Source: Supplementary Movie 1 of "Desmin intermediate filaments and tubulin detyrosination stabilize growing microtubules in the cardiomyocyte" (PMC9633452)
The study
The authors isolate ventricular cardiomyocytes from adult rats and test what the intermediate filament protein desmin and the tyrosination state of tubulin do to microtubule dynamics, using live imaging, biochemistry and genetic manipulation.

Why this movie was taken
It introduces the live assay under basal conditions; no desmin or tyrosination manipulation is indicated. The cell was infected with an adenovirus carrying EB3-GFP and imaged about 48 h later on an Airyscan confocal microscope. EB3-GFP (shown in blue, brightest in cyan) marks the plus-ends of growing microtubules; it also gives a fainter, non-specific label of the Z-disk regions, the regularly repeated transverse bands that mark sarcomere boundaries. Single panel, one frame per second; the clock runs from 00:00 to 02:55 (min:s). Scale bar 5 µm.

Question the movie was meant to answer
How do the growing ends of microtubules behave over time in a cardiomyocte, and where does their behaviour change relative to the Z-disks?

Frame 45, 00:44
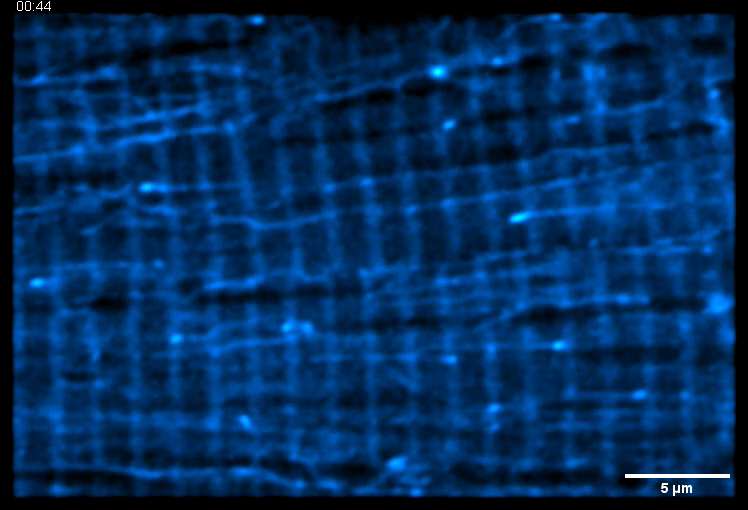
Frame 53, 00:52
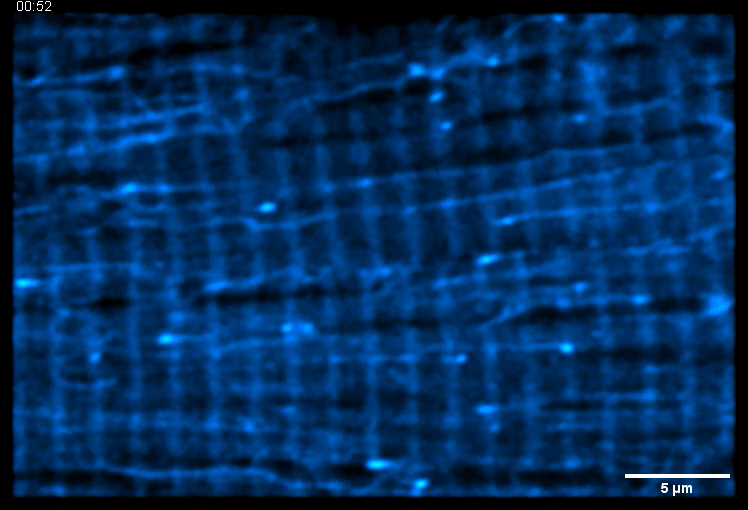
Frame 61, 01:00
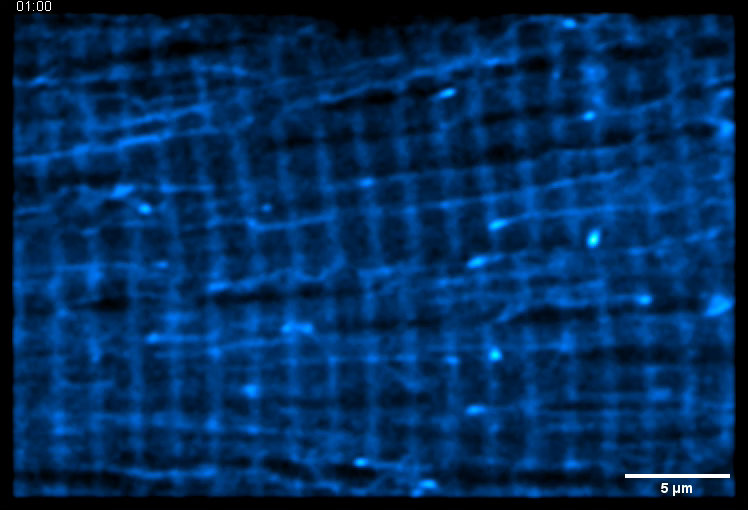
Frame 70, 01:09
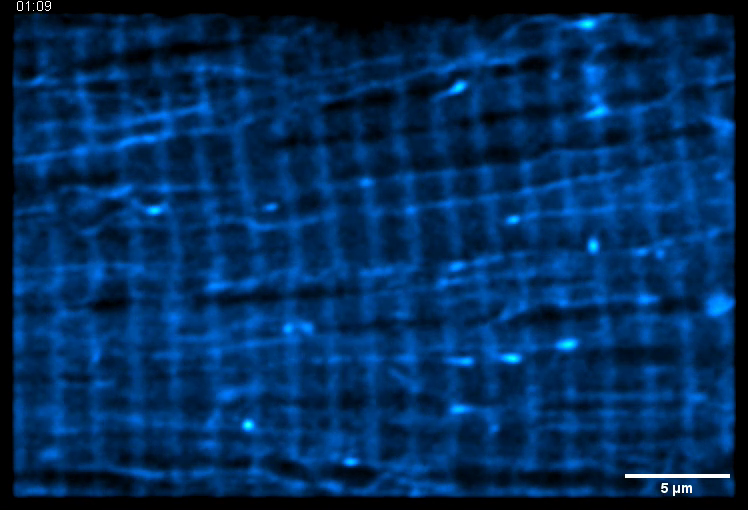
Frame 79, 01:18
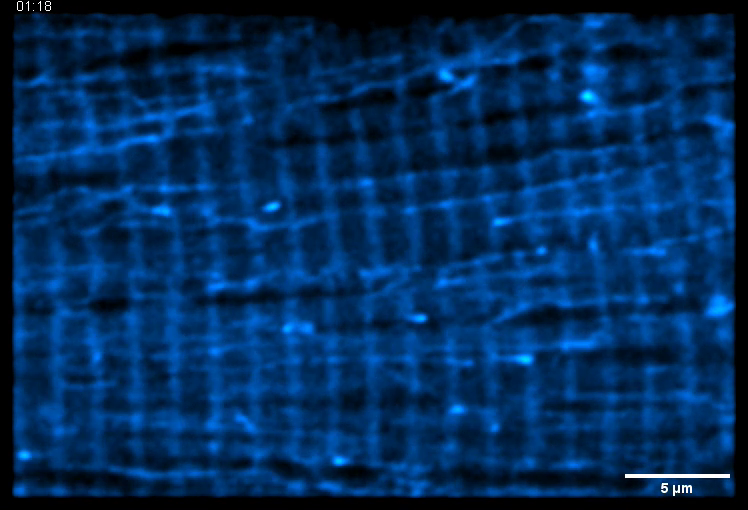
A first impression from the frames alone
A third stationary EB3-rich patch where one end arrives, another departs in the opposite direction, and a cap later forms again. Seen: the strip is present from 00:00 to 02:55. A comet creeps toward its base from about 00:44, becomes very bright there at 01:05, then spreads into a streak at 01:09-01:10. By 01:15-01:18 a compact comet lies just beside the strip. It grows away in the opposite direction until about 01:50, trailing a curved shaft that leads back to the strip. From about 02:25 a cap forms near the same base and is bright at 02:30. The notes list other stationary patches but not this one, and they treat these events separately. Inference: the strip may nucleate, anchor or deflect microtubules. Candidates include a Golgi element, a dyad or T-tubule membrane, or a crossing bundle. A true U-turn is less likely than two opposed microtubules.

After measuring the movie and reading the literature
Growing microtubules stop and start at one Z-disk
At one sarcomere boundary in one heart muscle cell, one growing microtubule tip stalls and fades, another sets off the opposite way seconds later, and tips flare there again; this fits the known habit of microtubules to pause and start at Z-disks, and the film cannot show whether a special centre is involved.

What decides the mechanism, a tubulin label, Golgi or gamma-tubulin markers or washout, is absent from these files, and the tests that could be run for a special site came out null. This report covers one site in one cell.

The sequence the first reader described is real. A growing microtubule end creeps rightwards to a junction between one Z-disk and a longitudinal track. It flares at frames 64-66, then spreads and dims. At frames 74-76 a cap rises from the same junction and grows leftwards on a curved path, leaving a clear shaft. Three later caps form at or beside the junction. I found no drift, duplicated frames or bleaching that would explain this.

The site is less special than claimed. The conspicuous stationary patch lies 1.9 µm above the junction where the events happen. Comet starts and ends are not enriched at either place, though that tracker handled this event poorly. A retuned tracker recovers the event and finds arrivals followed by opposed departures no more often than after shuffling track times (8, 4 and 1 pairs against 5.4, 2.9 and 0.45). In four other EB3 movies such pairs are also at chance. The single pair inspected was a passing comet beside an unrelated departing one.

One microtubule turning back, or two? Two is better supported. The incoming shaft stays visible until about frame 100, then disappears while a faint spot retreats along it; the departing shaft and cap survive. Some measurements go the other way. The cap seems to slide continuously through the bend. A dim spot present before arrival is gone just before departure. Contrast at the bend dips together with the incoming shaft. A tight turn followed by a break would fit these, so it is unlikely but not excluded.

The source paper already reports that initiations, pauses and rescues favour Z-disks, and suggests Golgi outposts nearby as the source of initiations. Static Golgi elements nucleating microtubules in both directions are established in skeletal muscle. Nothing here identifies a Golgi element, dyad or T-tubule.

I conclude that this is one vivid example of known Z-disk behaviour: most likely a pause and later loss of one microtubule, with initiation or rescue of another nearby (inference, about 0.7). What is left as new is a description of a single site. Two-colour tubulin/EB3 imaging would separate two ends from a turn; GM130 or AKAP9 labelling would test for a nucleation site.

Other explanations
1) A local organising site (Golgi outpost or similar) nucleates the departing and later ends. For: one departure and three later caps at one place; the authors invoke Golgi outposts near Z-disks. Against: bright patch 1.9 µm from the events; no enrichment (weak test); no marker. About 0.15 as the main cause; compatible with the best explanation if the departing end is an initiation.
2) One microtubule makes a hairpin turn of about 0.4 µm radius and later breaks at the bend. For: near-continuous cap path 594,112 -> 598,108 -> 595,101 -> 587,96; brightness falls then recovers; a break would explain the leftward retreat and the dip in link contrast. Against: needs both a very tight turn and a break; the departing shaft also joins the right-hand track in frames 132-136 and survives loss of the supposed rear half. About 0.1.
3) Two tracks at different depths that merely overlap in projection: cannot be excluded in a single plane; a version of the best explanation.
4) First reader's refuter, ends only crossing on tracks that extend past the site: not met for the bright pair (arrival stops, departure starts there).
5) Imaging artefact (drift, duplicated frames, bleaching): a check finds none. About 0.02.

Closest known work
Nearest: PMC9633452 (opened; source): same movie, Z-disk bias for initiation, pause and rescue, Golgi-outpost suggestion. Left as new: only a single-site description of one arrival, one opposed departure and three later caps.
PMC6759837 (opened; Oddoux et al. 2019): in mouse skeletal fibres, static Golgi elements nucleate microtubules that grow bidirectionally, with EB3-GFP and nocodazole washout; it summarises the 2013 JCB paper (not opened). Differs: skeletal muscle, Golgi identified.
PMC10171867 (opened in part): GLUT4 at microtubule intersections described as nucleation sites, EB3-GFP comets, skeletal muscle.
PMC7725499 (opened in part): Golgi and nuclear envelope as organising centres in P3 cardiomyocytes after nocodazole; perinuclear, not Z-disk, no live EB3 in the passages read.
PMC7349303 (opened in part; review): nuclear envelope as the dominant centre in striated muscle.
PMC7394546 (abstract only): plus-ends turn in fly neurons.

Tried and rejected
First tracker over-linked and missed the known event: pair counts discarded, enrichment test kept only as weak. A check returned no output; rerun as a check, which recovers the event. Hairpin tested by lattice contrast over time: disfavoured by the surviving departing shaft, but the simultaneous dip in link contrast goes the other way, so not excluded. Nucleation hub tested by start/end enrichment: no support. Coupling tested by shuffling track times: not above chance in any movie. Artefacts tested in a check: none. Not possible here: marker labelling, washout, FRAP.

